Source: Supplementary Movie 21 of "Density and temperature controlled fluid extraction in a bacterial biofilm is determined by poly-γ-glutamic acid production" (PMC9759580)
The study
The authors place B. subtilis cells on MSgg agar, a biofilm-promoting minimal medium, and film the first hours of colony biofilm growth, asking how cell density, temperature and matrix genes affect it.

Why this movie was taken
A drying droplet normally leaves a dense 'coffee ring' of cells around a sparser interior. For comparison, cells were spin-coated (10 µL dropped onto agar rotating at 2000 rpm) to give a deposit without an initial high-density region. The text groups this movie with the homogeneous deposits; its own caption gives only the number. Single-panel brightfield, no fluorescent marker, imaged from below through about 4 mm of agar on an inverted microscope. Strain, temperature and objective (2x or 10x) are not stated for this movie; most early-growth filming was at 38 °C. There is no printed clock or scale bar, and the frame interval is unknown.

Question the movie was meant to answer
When cells start evenly spread, how does the young colony change over time, and does any change have a place of origin or a direction?

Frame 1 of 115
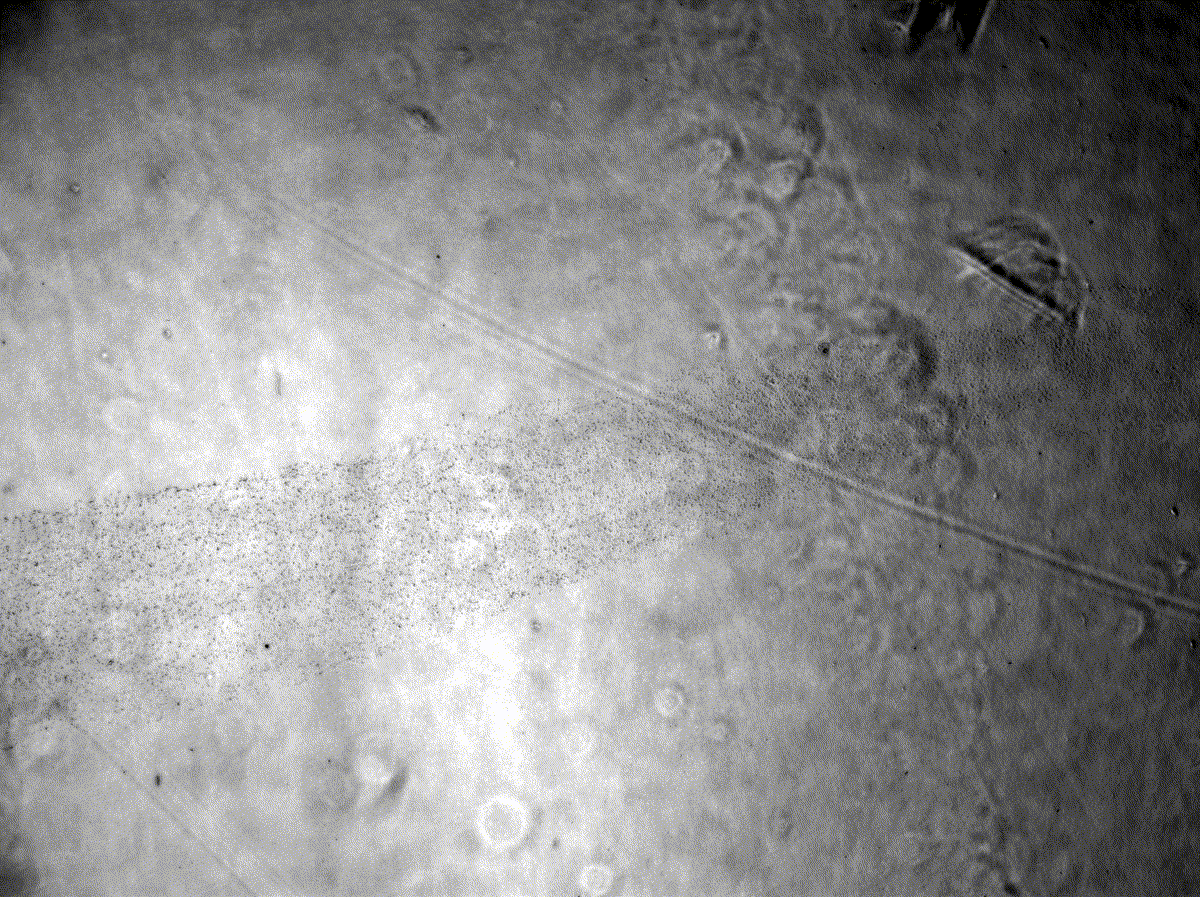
The system is a founding population of *Bacillus subtilis* on MSgg agar, which supplies food and water from below while air reaches the cells from above. In other work on this medium, such cells divide, and many switch from separate swimming rods to non-motile chains. Spo0A activity leads to SinI blocking the repressor SinR, which releases the genes for the exopolysaccharide and TasA fibres that bind a biofilm. Surfactin and flagella can also move cells over wet agar. Crowding sets how fast neighbours meet, share secreted products and deplete nutrients, so a coffee ring gives its dense rim a head start. Spin-coating removes that rim, testing whether the colony then changes everywhere together or still from some starting place.

At present the cells are a sparse, newly settled inoculum: fine dark specks, probably single cells or small clumps, separated by bare agar, with no continuous layer or visible matrix. They occupy a band, probably a streak of liquid flung outward by the spin, rather than the whole surface. Inside it they are spread fairly evenly, but specks line up along part of one border, perhaps a weak drying line, so the deposit is not perfectly uniform. One frame cannot show whether any cells are moving or dividing.

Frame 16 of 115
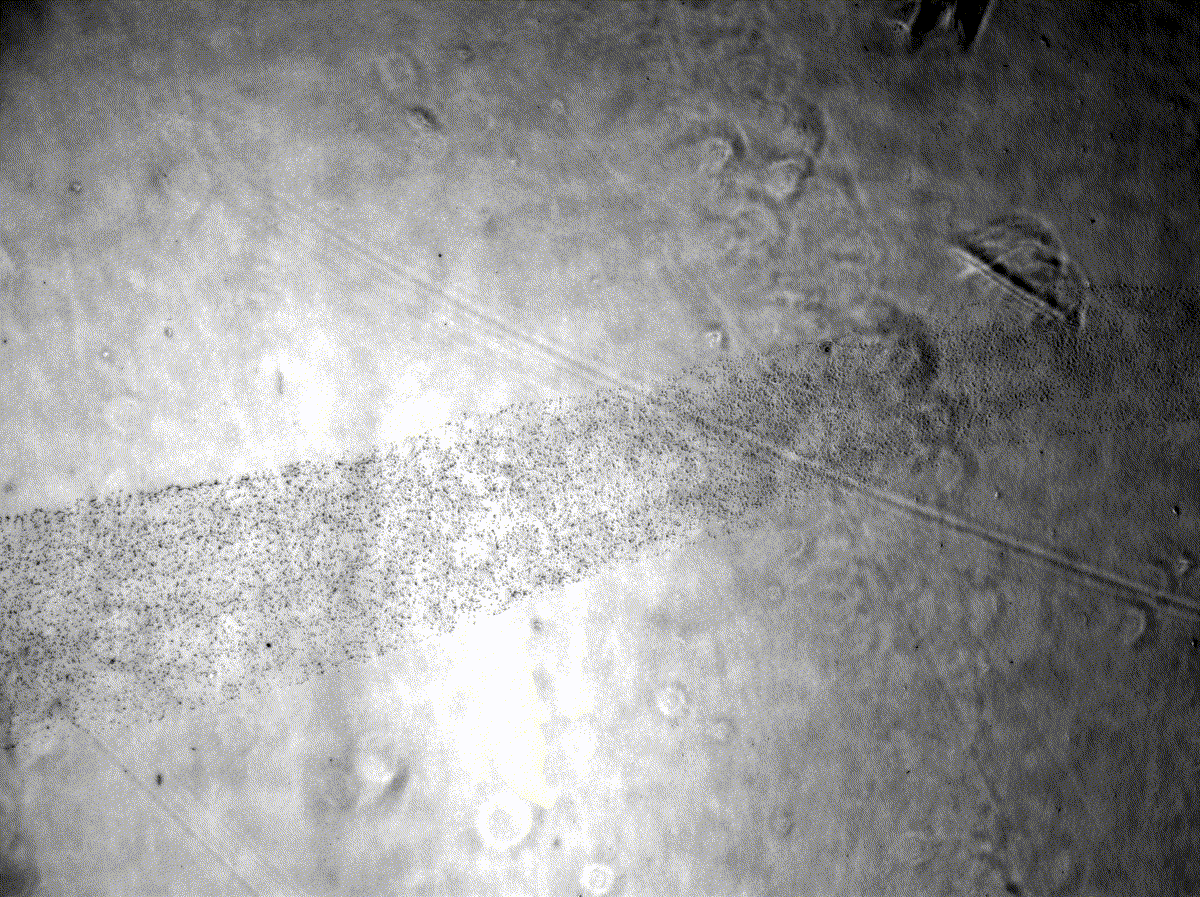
The founder cells are now growing where they landed. Across the deposit the fine specks have gradually become darker and larger, most likely because each founder has divided and its daughters stayed beside it as a microcolony. The band's borders have not moved, and the agar outside remains bare, so there is no sign of swarming or of surfactin-aided spreading. At this magnification, daughter cells held together in chains would look the same as separate cells that simply stay put.

The thickening occurs along the whole band at about the same time, with no front starting from either border. This fits cells too sparse to compete yet, each fed by its own patch of agar. The far end of the band, barely detectable before, now shows as a continuation of the same deposit; its faint cells have probably multiplied into view rather than migrated there. Background brightness also rose somewhat, which may exaggerate the darkening, but not the growth of individual specks.

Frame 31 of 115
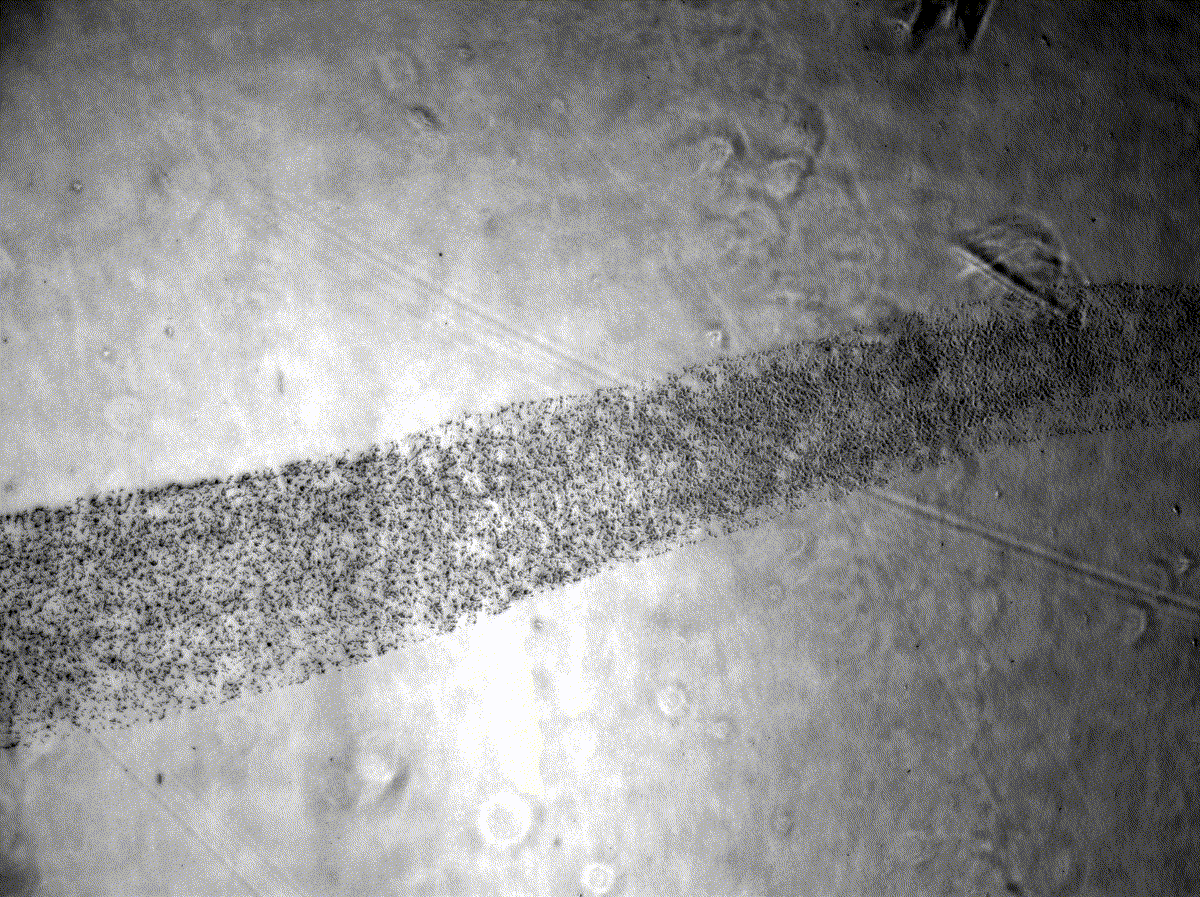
The microcolonies keep growing and are starting to merge. Each cluster has darkened and widened on its original site, narrowing the bare gaps, and toward the far end the deposit now masks much of the agar texture. Darkening seems faster in the later part of the interval, as expected if division is exponential, though opacity is not a cell count. The surrounding agar stayed about equally bright, which strengthens the case for real growth.

The deposit still thickens throughout, with no travelling front. Its borders stay put, so new cells are filling the interior rather than spreading. The border where founders had lined up is fusing into an almost continuous dark line, while the thinly seeded opposite margin lags in places. Local founder density therefore seems to set how soon neighbours meet. Crowded cells are probably beginning to share secreted products and draw on the same nutrients and oxygen, but matrix production cannot be seen here.

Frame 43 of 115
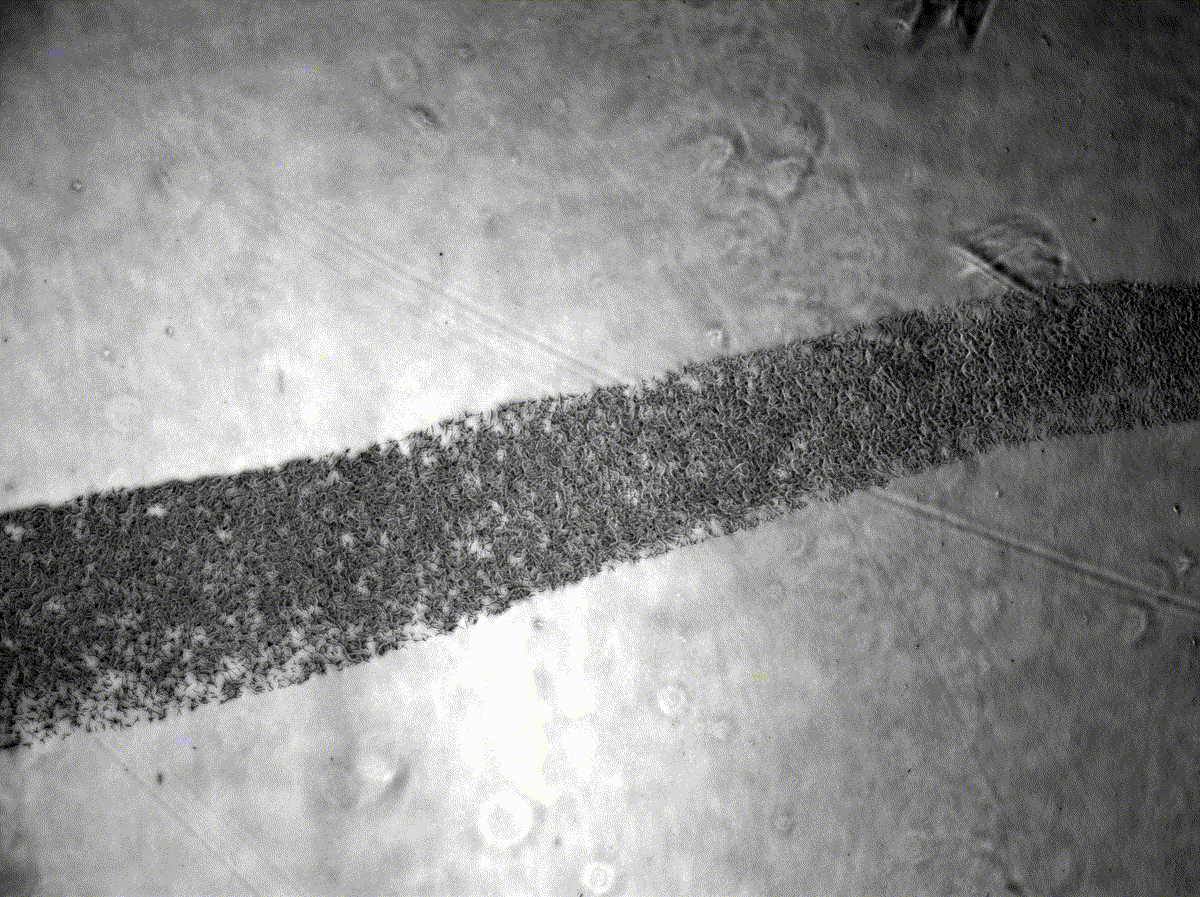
The microcolonies have joined into a nearly continuous sheet, because their descendants keep growing into the remaining bare agar. The gaps close steadily from their edges, and the largest openings shrink in place. Swimming or swarming cells would probably have filled or rearranged them, so local growth still explains the filling best.

Rounded specks have become short, elongated strands that interlock in many directions. The daughters are probably staying attached end to end as chains, which push and bend against neighbours as they lengthen. This makes the chaining that I could not judge earlier more likely, although aligned groups of separate cells remain possible.

Closure follows founder density: the crowded interior and the lined-up border fuse first, while the sparse opposite margin stays open. No front sweeps along the band. The outer borders have become bristly in places but advance very little. Contact now probably couples the cells mechanically, so continued growth may start forcing them upward; neither layering nor matrix can be identified yet.

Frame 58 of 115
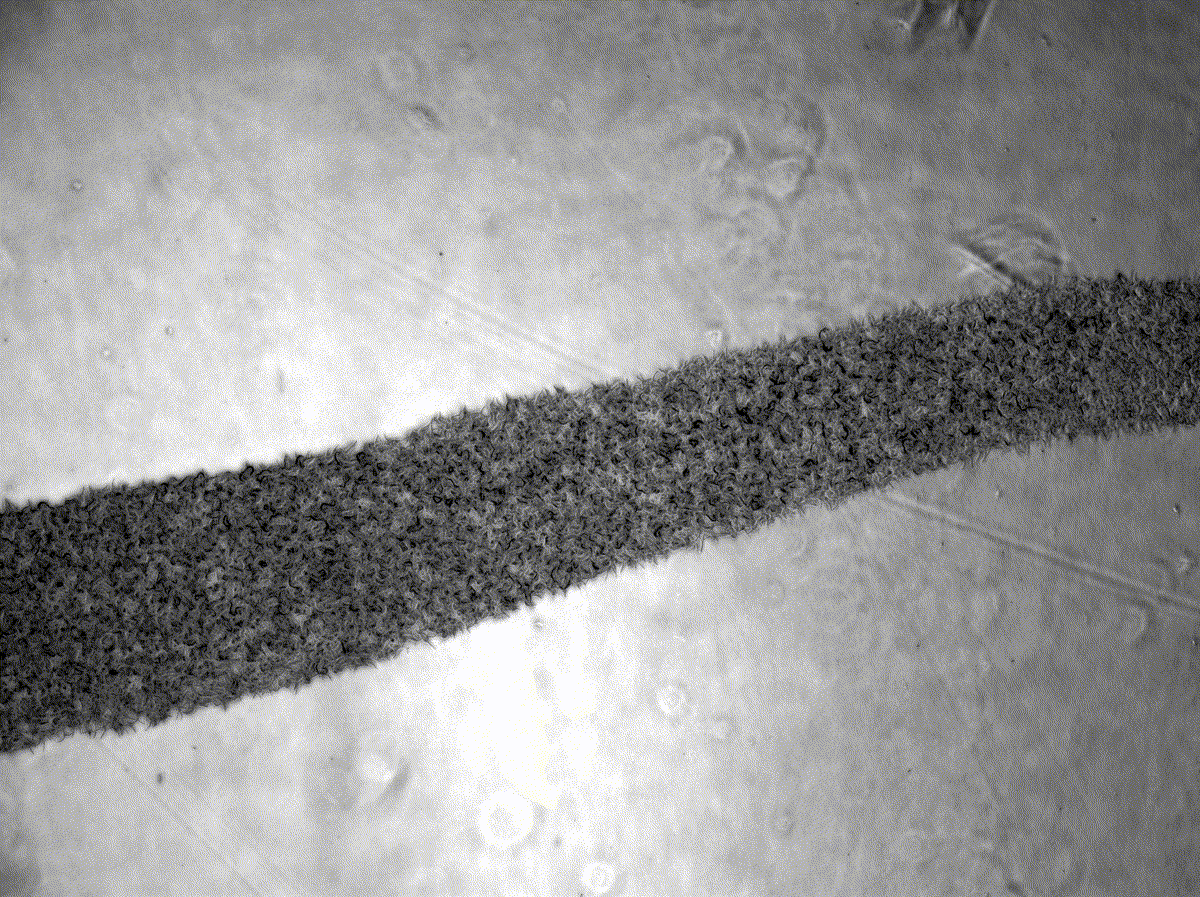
The cells have closed the remaining gaps and now form one sheet, which is probably beginning to thicken. The thinly seeded margin filled steadily from its existing clusters until it became almost indistinguishable from the interior, so continued growth has largely erased the early density differences.

As free agar ran out, the fine weave became coarser: strands look longer and more curved, and dark patches alternate with paler ones. Confined chains that keep elongating would probably bend, buckle and climb over one another, giving patches of unequal thickness. Aligned bundles or a focus shift could contribute to this texture, and matrix remains unidentified.

The coarsening showed an order, appearing first in the wider end of the band and only late at the far, narrower end. This may reflect earlier crowding, but uneven focus makes a travelling front uncertain. Strand ends now bristle outward along both borders, which advance only slightly, as expected from chains pushed outward by growth rather than swarming.

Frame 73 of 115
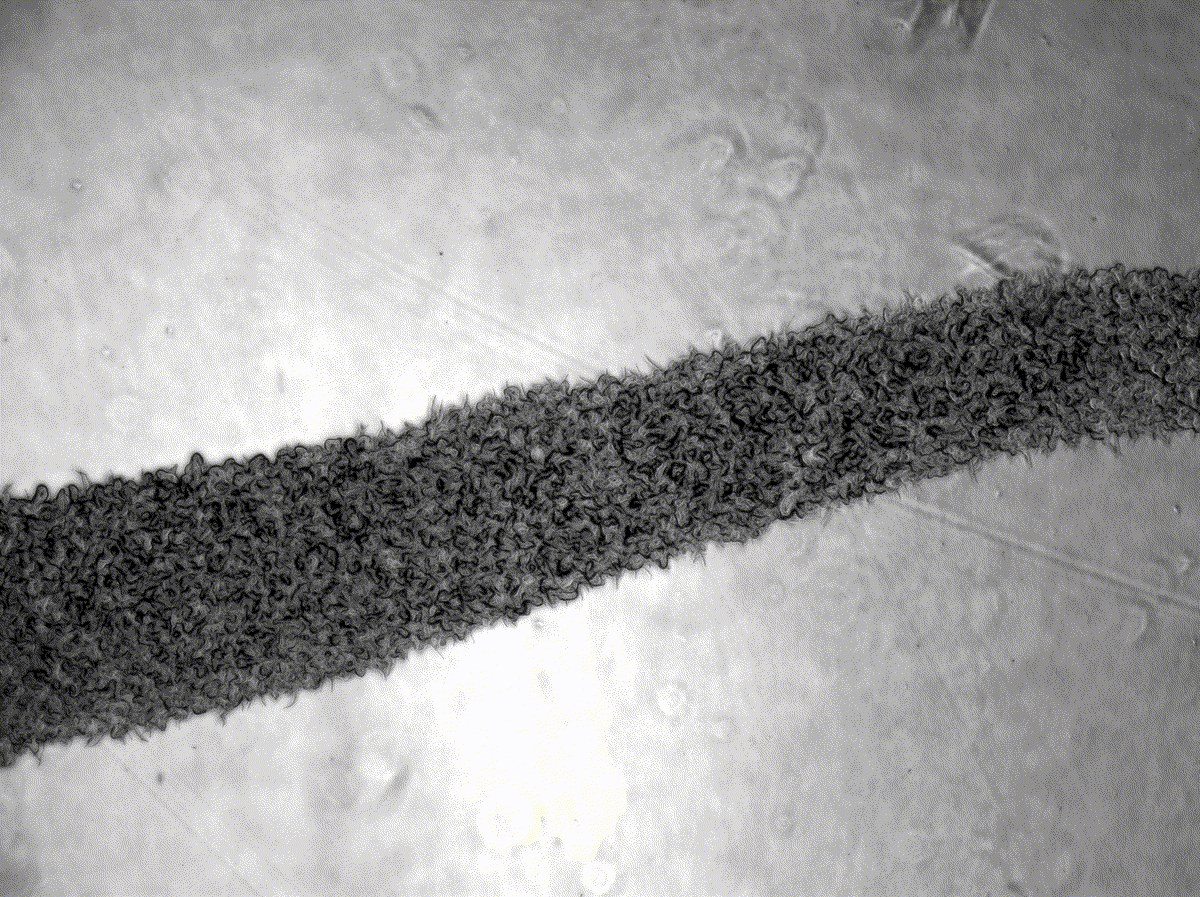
The sheet is reorganising into coarser, thicker strands, probably because the chains keep elongating with no free agar left inside the band. Fine, short strands give way to bold hooks, loops and serpentine folds, as expected if bound chains bundle, buckle and ride over one another. The change is gradual, with no sudden collapse or flow. Matrix could help hold such bundles together, but brightfield cannot show it, and some of the contrast could come from folds rising out of focus.

There is a hint of order across the band: looped strands stand out early along one long border, then in the interior, while the opposite margin stays finer for longest. It is patchy, not a sharp front. The narrow end has now coarsened too, so its earlier lag was only a delay.

Both borders creep outward by a small fraction of the band's width, bearing rounded loops and protruding chain ends. Pushing by growth still explains this better than swarming.

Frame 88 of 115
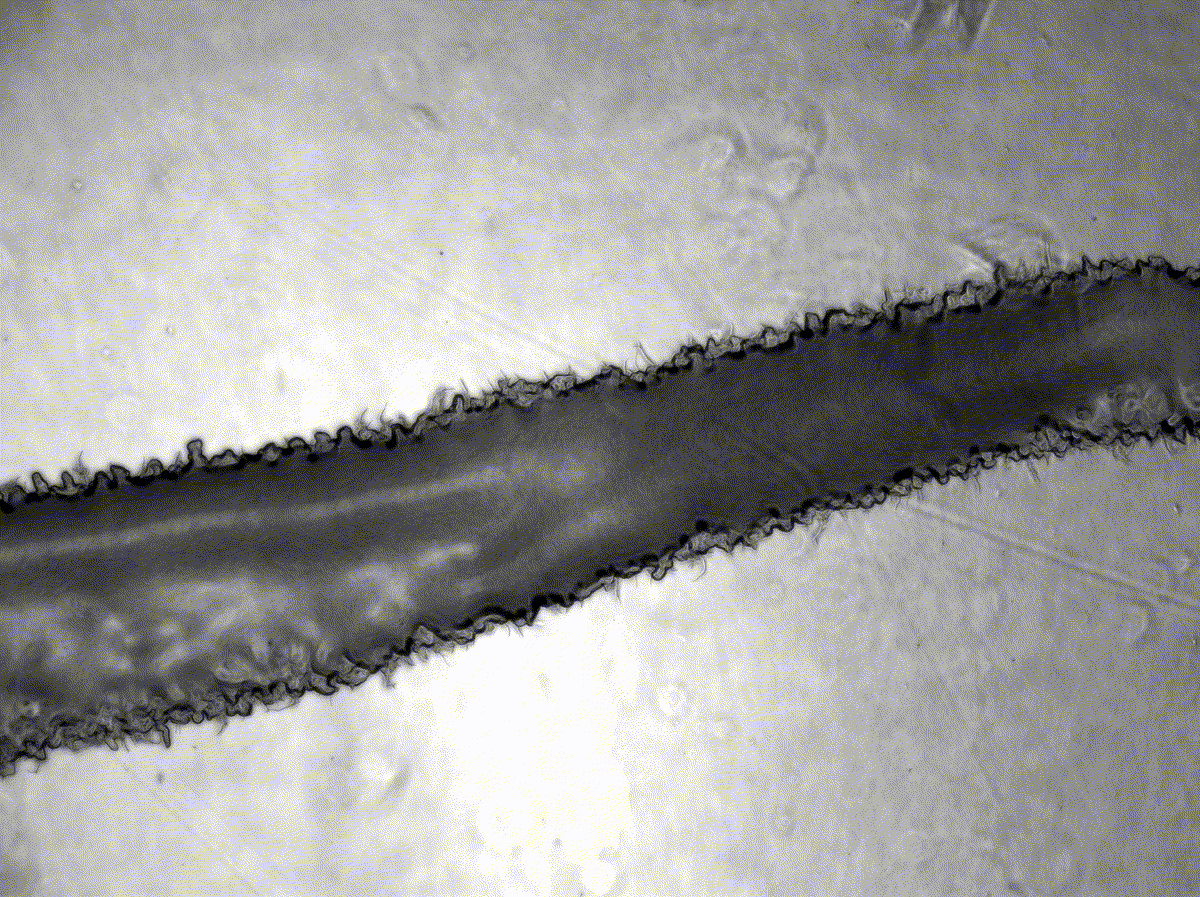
The colony interior abruptly loses its strand texture, probably because bound chains become separate cells or bundles suspended in fluid. The strands first loosen into paler, broad swirls, then blur into a nearly smooth sheet. In other work on *B. subtilis*, SigD switches on flagella and the autolysins that split chains, and secreted poly-γ-glutamate draws water from the substrate, creating fluid regions where cells move (PMC12934947). Neither cells nor flow can be resolved here, so surfactin levelling the surface, or thickening that hides the strands, also remains possible.

The loosening begins almost together along the band, within about two frames everywhere except the far narrow tip, which lags by about three. Its clearer order is across the band: the side where founders had lined up leads, and the thinly seeded margin of the wide half follows about six frames later, without a sharp front. The smoothing that comes next is more directional. It starts in the narrower half and spreads toward the wide end, while swirls persist at the tip and along the late margin. An even deposit thus switches nearly, but not exactly, at once.

Both edges keep a rim of folded chains and creep outward at the same pace as before, each by 4–5% of the band's width, so any motility is confined inside rather than swarming outward.

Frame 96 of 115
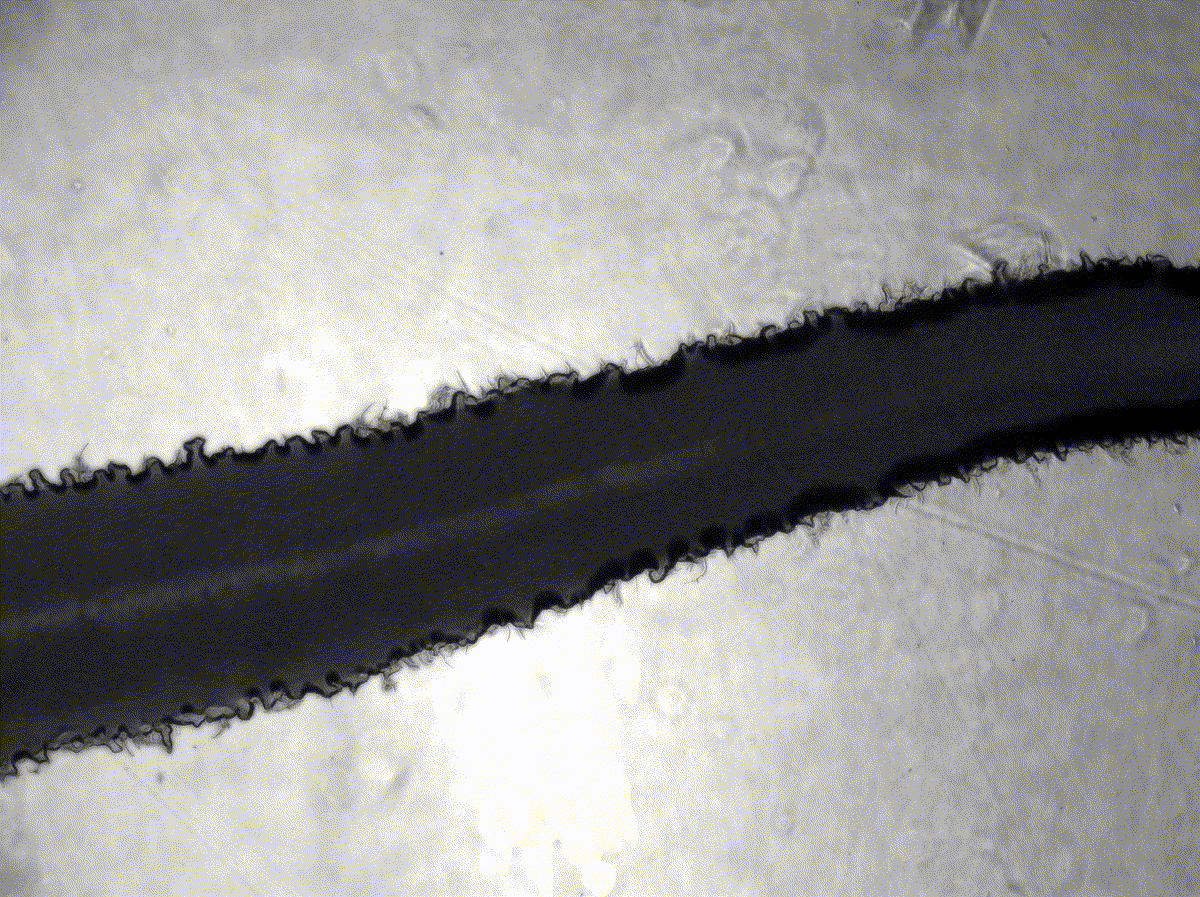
The colony finishes its interior transition and now behaves like a smooth, fluid body within its rim of chains. The last swirls, along the late margin and near the narrow tip, dissolve quickly early in the interval; the interior then darkens more slowly, probably through thickening, since the surrounding agar stays about equally bright.

The surface appears to round up. A pale stripe, first off-centre, settles on the midline as the late side smooths, as expected if it marks the flat crest of a dome refracting light. Very dark pockets enlarge just inside the borders, between folds, first in the narrower half. They fuse into continuous bands toward the narrow tip, while only small ones form toward the wide end. They may be steep liquid edges, or cells gathering there.

This strengthens the case for water uptake, perhaps through osmotic matrix, without excluding surfactin or motility. The borders still creep outward but only about half as fast as before, so the rim of chains probably slows the fluid edge rather than stopping it.

